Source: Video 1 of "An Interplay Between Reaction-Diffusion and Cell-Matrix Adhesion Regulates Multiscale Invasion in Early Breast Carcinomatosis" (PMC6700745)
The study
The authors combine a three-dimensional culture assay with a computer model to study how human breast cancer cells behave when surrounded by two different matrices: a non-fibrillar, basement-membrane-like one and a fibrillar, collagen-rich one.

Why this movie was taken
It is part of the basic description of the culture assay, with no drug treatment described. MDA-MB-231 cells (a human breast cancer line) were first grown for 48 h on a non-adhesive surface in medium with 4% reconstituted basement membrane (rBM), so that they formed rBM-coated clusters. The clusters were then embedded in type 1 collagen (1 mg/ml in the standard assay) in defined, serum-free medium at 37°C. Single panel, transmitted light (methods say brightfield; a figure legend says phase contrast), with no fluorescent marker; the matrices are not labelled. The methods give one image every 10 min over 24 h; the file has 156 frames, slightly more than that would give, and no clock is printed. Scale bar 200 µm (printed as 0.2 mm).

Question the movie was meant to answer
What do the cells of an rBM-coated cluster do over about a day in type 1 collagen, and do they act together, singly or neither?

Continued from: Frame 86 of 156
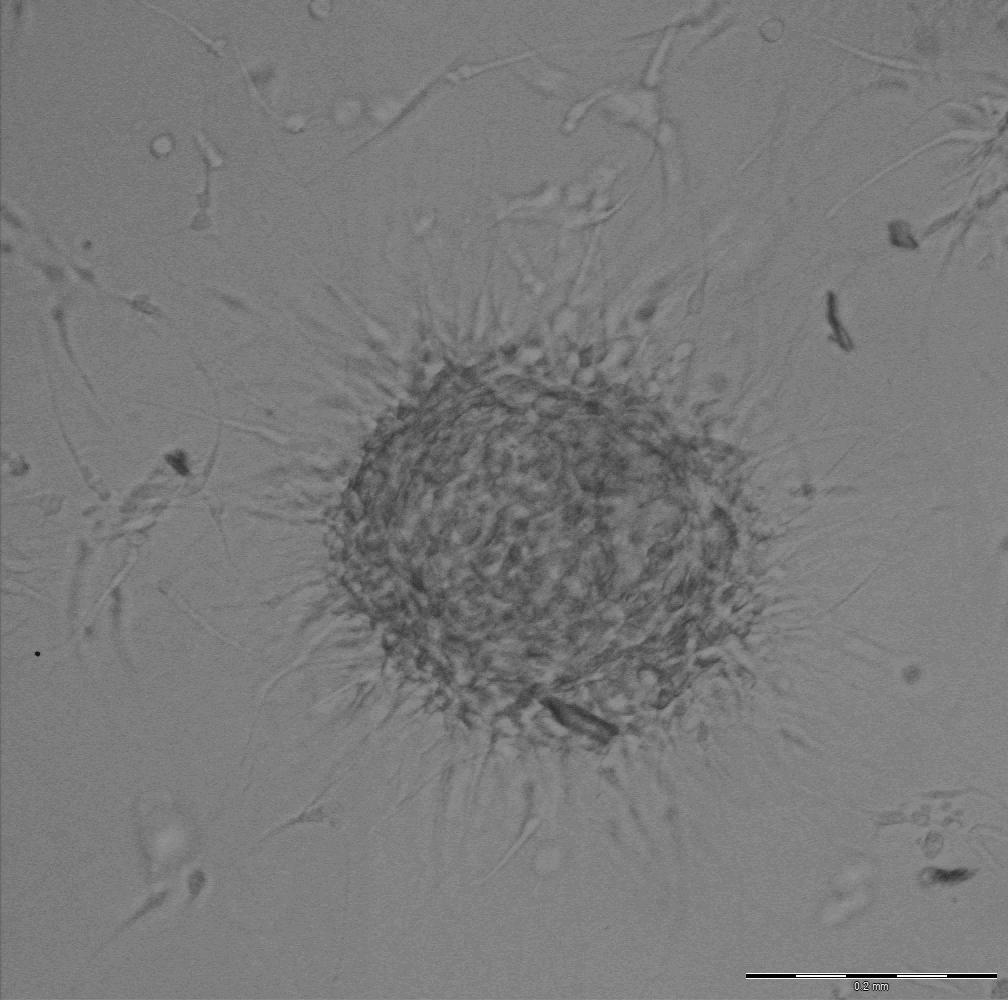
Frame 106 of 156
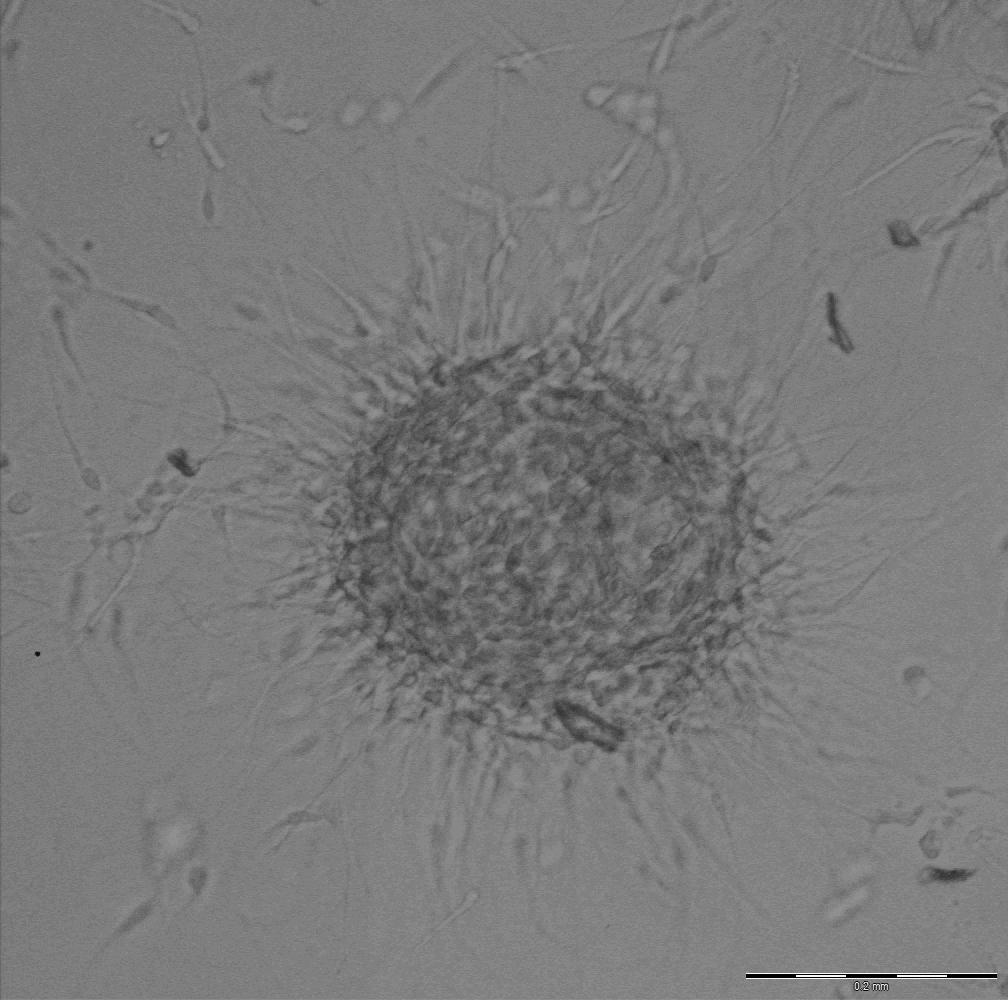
Cells keep peeling off the cluster singly into the collagen, while the dense core stays close to 330 µm across over a nominal three hours or so. Below it, the spindle that slid off the lower rim several hours ago travels roughly 80 µm farther, about 25 µm per hour, and now sits more than 100 µm from the rim with no visible tail back. This is the strongest case yet for detachment, although a projected view cannot say which layer of the cluster it came from. Two dark spindles beyond the upper rim move only about 20 µm, so each cell seems to set its own pace, probably according to its adhesions and local pores.

The fringe of processes and slender bodies also thickens below and on the right, suggesting that more rim cells are following, not one leading group.

Above, elongated cells now span the gap to the outlying group. They may have come from either side, and traction-aligned fibrils could guide them. At upper left, one of the two daughter cells elongates and crawls about 60 µm away while its sister stays, so even fresh sisters separate. The rounded cell beside them becomes small and irregular, from respreading or dying.

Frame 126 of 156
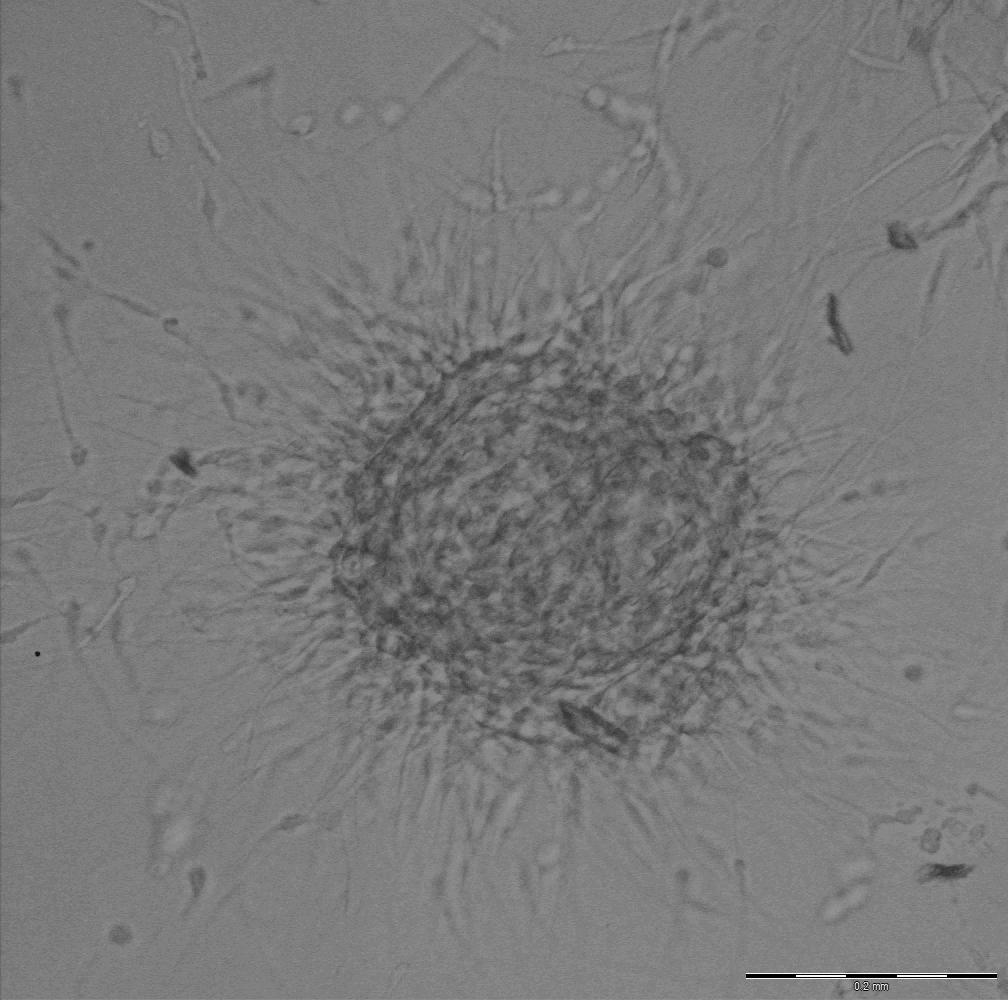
Individual exit is turning into a broad dispersal zone, with many rim cells now spread between the core and open collagen. Over a nominal three hours or so, the upper and left fringes gradually fill with short, radially elongated bodies, while the core reaches only about 340 µm across. Outward-pointing cells with gaps between them suit parallel single-cell invasion more than cohesive strands. At the right, though, two spindles move outward in file by about 30–35 µm each, the rear one coming out of the fringe along the path of the first. It may be following aligned fibrils or a cleared track, or a contact too fine to see.

Below the cluster, the separate spindle keeps going alone by roughly another 80 µm and fades near the edge of the field, so its departure from the cluster is well supported.

Other cells in the gel do not simply keep going outward. Beyond the upper right rim, a dark spindle rounds up after little net travel, and another at lower left does the same. Mitosis or adhesion loss could explain this; neither divides yet.

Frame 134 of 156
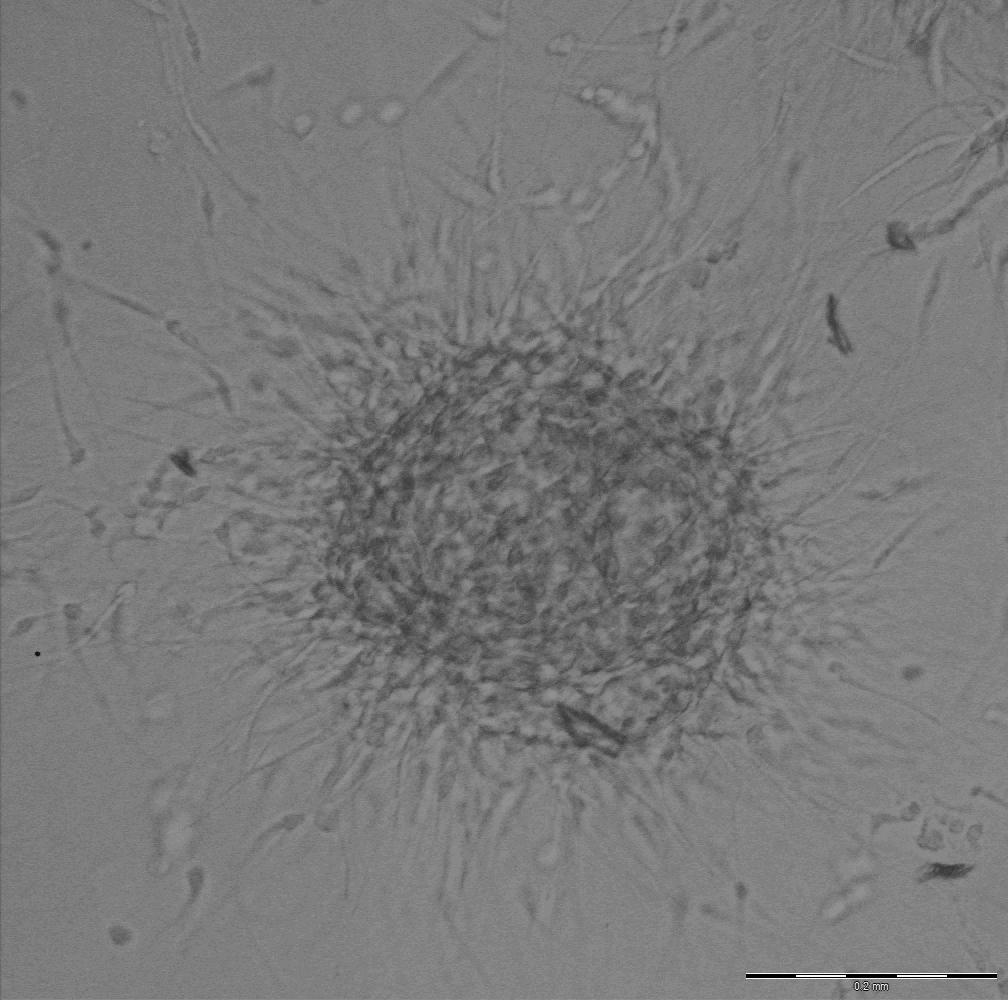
The dispersal zone keeps spreading through small, uncoordinated moves. Over nominally 80 min, part of the upper-left rim changes from a nearly continuous band of flattened cells into a more broken one that grades into the fringe. This suits weak cohesion letting neighbours part, and probably a breached rBM coat, although a slight shift in focus could also break up the outline. The dense core probably still holds most of the cells.

At the right, the two spindles in file each advance about 15 µm and keep their spacing, and another separate spindle lengthens and moves 15–20 µm outward with no visible tail to the core. Above the cluster, the cells spanning the gap to the outlying group largely hold their places.

The rounded cell beyond the upper right rim stops being round within the first 20 min or so and becomes irregular and lobed. The paler body beside it was already there as a neighbouring cell, so it is not evidence of a daughter. The lobed cell could be dividing, respreading or beginning to fragment; two daughters cannot be confirmed. The rounded cell at lower left remains round.

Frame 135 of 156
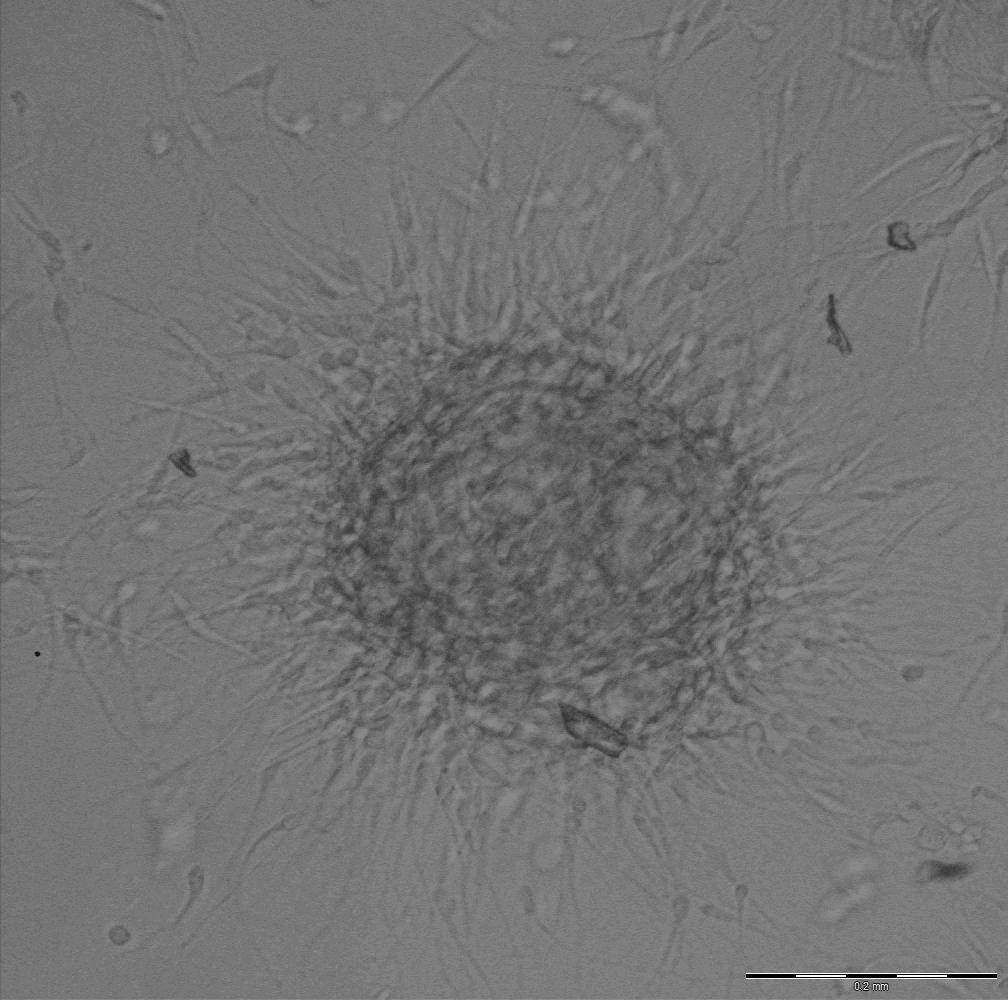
The cluster shows no clear new step of invasion over this nominal 10 min. The focal plane has shifted: several immobile, sharp-edged bodies that look like debris sharpened or blurred in place. What the new depth adds is a view of how invasion is organised there. Slender cells and processes radiate from nearly the whole margin, most densely above and below. Around the lower flank, several cells with a rounded or drop-shaped body and a thin process pointing outward lie roughly 100–130 µm from the core. They were faintly visible at the same positions before, so they did not migrate there now.

Gaps between these cells still suit single-cell invasion at several depths, probably by integrin-based traction along fibrils, although links outside this plane cannot be excluded. The core keeps its width.

The lobed cell beyond the upper right rim fades at this depth, leaving its fate unresolved; the lower-left cell remains round.

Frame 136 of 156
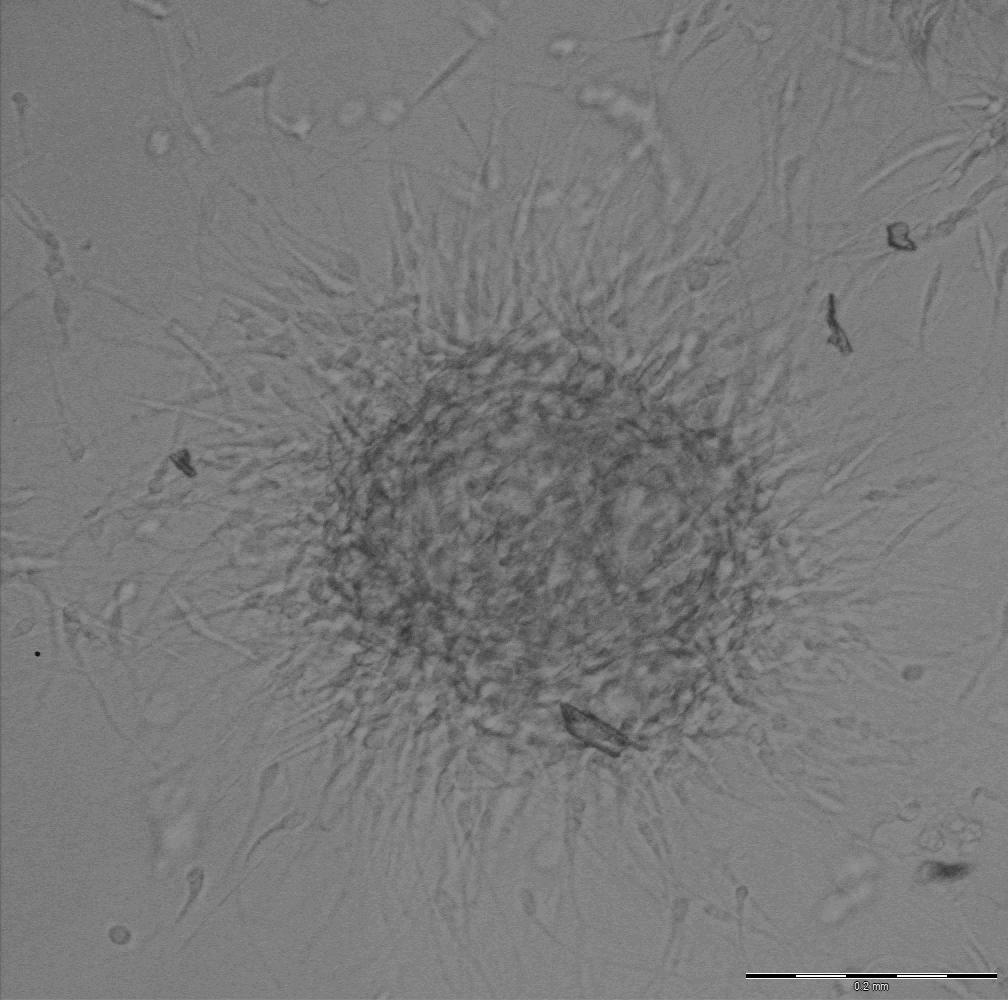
The cluster shows no detectable step of invasion over this nominal 10 min. The core keeps its width, its fine pattern of overlapping cells stays essentially the same, and the drop-shaped cells beyond the lower flank stay within a few micrometres of their places. Fixed debris is about as sharp as before, so focus is steady too. Ten minutes is therefore short compared with the time these cells need to change neighbours or move a body length, which fits the slow outward travel measured over hours.

In the gel, cells mainly reshape their processes. A small rounded cell at far upper left now shows a thin process, and a drop-shaped cell below the cluster shows a clearer tail toward open collagen. Both suit rapid actin-driven probing with little body movement, but such thin structures may only have become easier to see. The lower-left cell remains round.

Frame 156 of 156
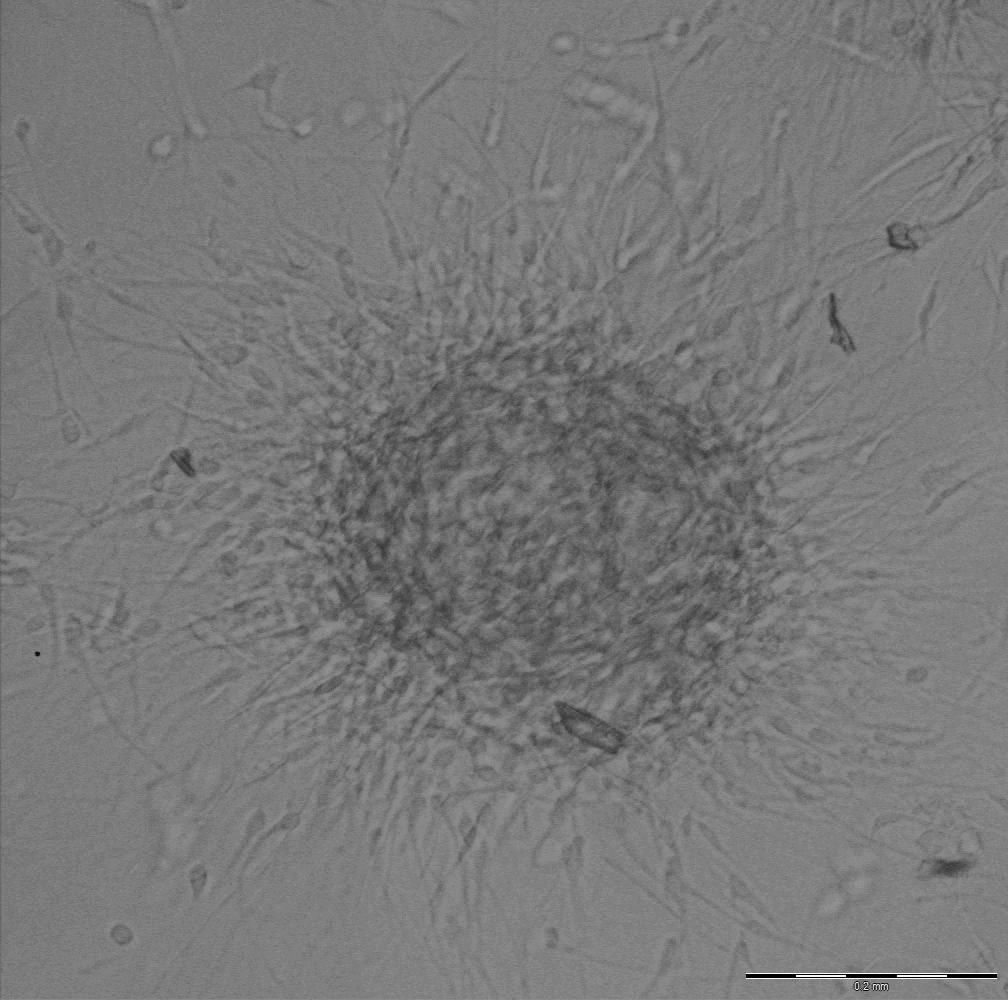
The cluster's cells continue to disperse individually around most of the margin while a dense core remains. Over a nominal three hours or so, separate oval and spindle-shaped bodies fill more of the fringe, most clearly on the left flank and upper right rim, yet the core stays roughly 330–340 µm across. Below it, the drop-shaped cells move outward by different amounts, from about 20 to nearly 50 µm, each with its broad end trailing and a thin process pointing into the gel. Adhesion to collagen and actomyosin pulling probably drive these moves, while weak cohesion lets neighbours separate.

The lower-left cell is still round, nominally almost six hours after rounding up. That is too long for ordinary mitosis, so arrest, adhesion loss or dying is more likely.

By the end, many cells invade singly but in parallel, with some possible strands and no cohesive front. Why the core persists is unclear: retained rBM, crowding or insufficient time could each contribute, and exit through the unlabelled coat was never directly visible.

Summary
MDA-MB-231 cells begin as a compact cluster about 280 µm across. Their cohesion is known to be weak, and they probably invade by gripping collagen through integrins and pulling with actomyosin. All times are nominal, because there is no clock and recording may have paused.

At first only a few rim cells protrude. By about 4 h (frame 24) cells already in the gel are spindle-shaped and fine processes ring most of the cluster, though focus shifts prevent timing their onset. By about 7.5 h (frame 46) these processes reach 50–100 µm while most cell bodies stay behind. By about 11 h (frame 66) the rim loosens, and by about 14 h (frame 86) separate spindles lie beyond it. From about 21 h to the end near 26 h (frames 126–156), many oval and spindle-shaped bodies fill a broad radial fringe. The dense core widens slowly and levels off at about 330–340 µm. One cell already in the gel divides (about 11 h, just after frame 66), and its daughters part. Passage through the rBM coat, collagen remodelling and proteolysis were not visible.

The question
The cells do neither purely: they disperse mostly as individuals, in parallel around the margin, with a few small files or strands. Three cells can be followed from the rim into open gel. One slides off the lower rim at about 8 h and travels more than 200 µm alone before fading near the edge of the field (frames 47–128); one leaves the upper right column and one the right rim (frames 66–134). At the right a second cell follows the first in file (frames 106–134). A strand bridges the cluster and an outlying group in frame 24, but cells may have entered it from either side. No cohesive front advances. Other work also finds that these E-cadherin-negative cells invade singly or as streams without cell-cell adhesion proteins (PMC6875428).

The movie answers the question partly. Dispersal and some single-cell departures are clear. Less clear is which layer of the cluster the cells came from and whether every fringe cell is detached, because nuclei and junctions are unlabelled and links may lie out of focus. One cluster cannot show how typical this is.

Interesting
1. Processes lengthen hours before most bodies follow (frames 46–86). The coat may delay body exit, or early traction may align collagen first. The lag is fairly certain, its cause unknown. Label laminin, image collagen by reflection, and compare uncoated clusters or inhibit MT1-MMP.

2. Within the radial fringe, some rim cells seem elongated along the margin (frames 86 and 134). They may be guided by remaining rBM, or flattened by crowding, and turn outward on reaching collagen. I am moderately unsure, because layers overlap. Track labelled nuclei and actin in three dimensions alongside stained rBM.

3. Small outlying groups are already widely spread by frame 24, and elongated cells later span the gap to the cluster. Small groups may escape sooner because they have thinner coats or fewer neighbours, and aligned fibrils may guide cells between them. Early spreading is fairly certain; guidance is a guess. Vary cluster size, coat and spacing, colour-code the two sources, and cut the collagen between them.

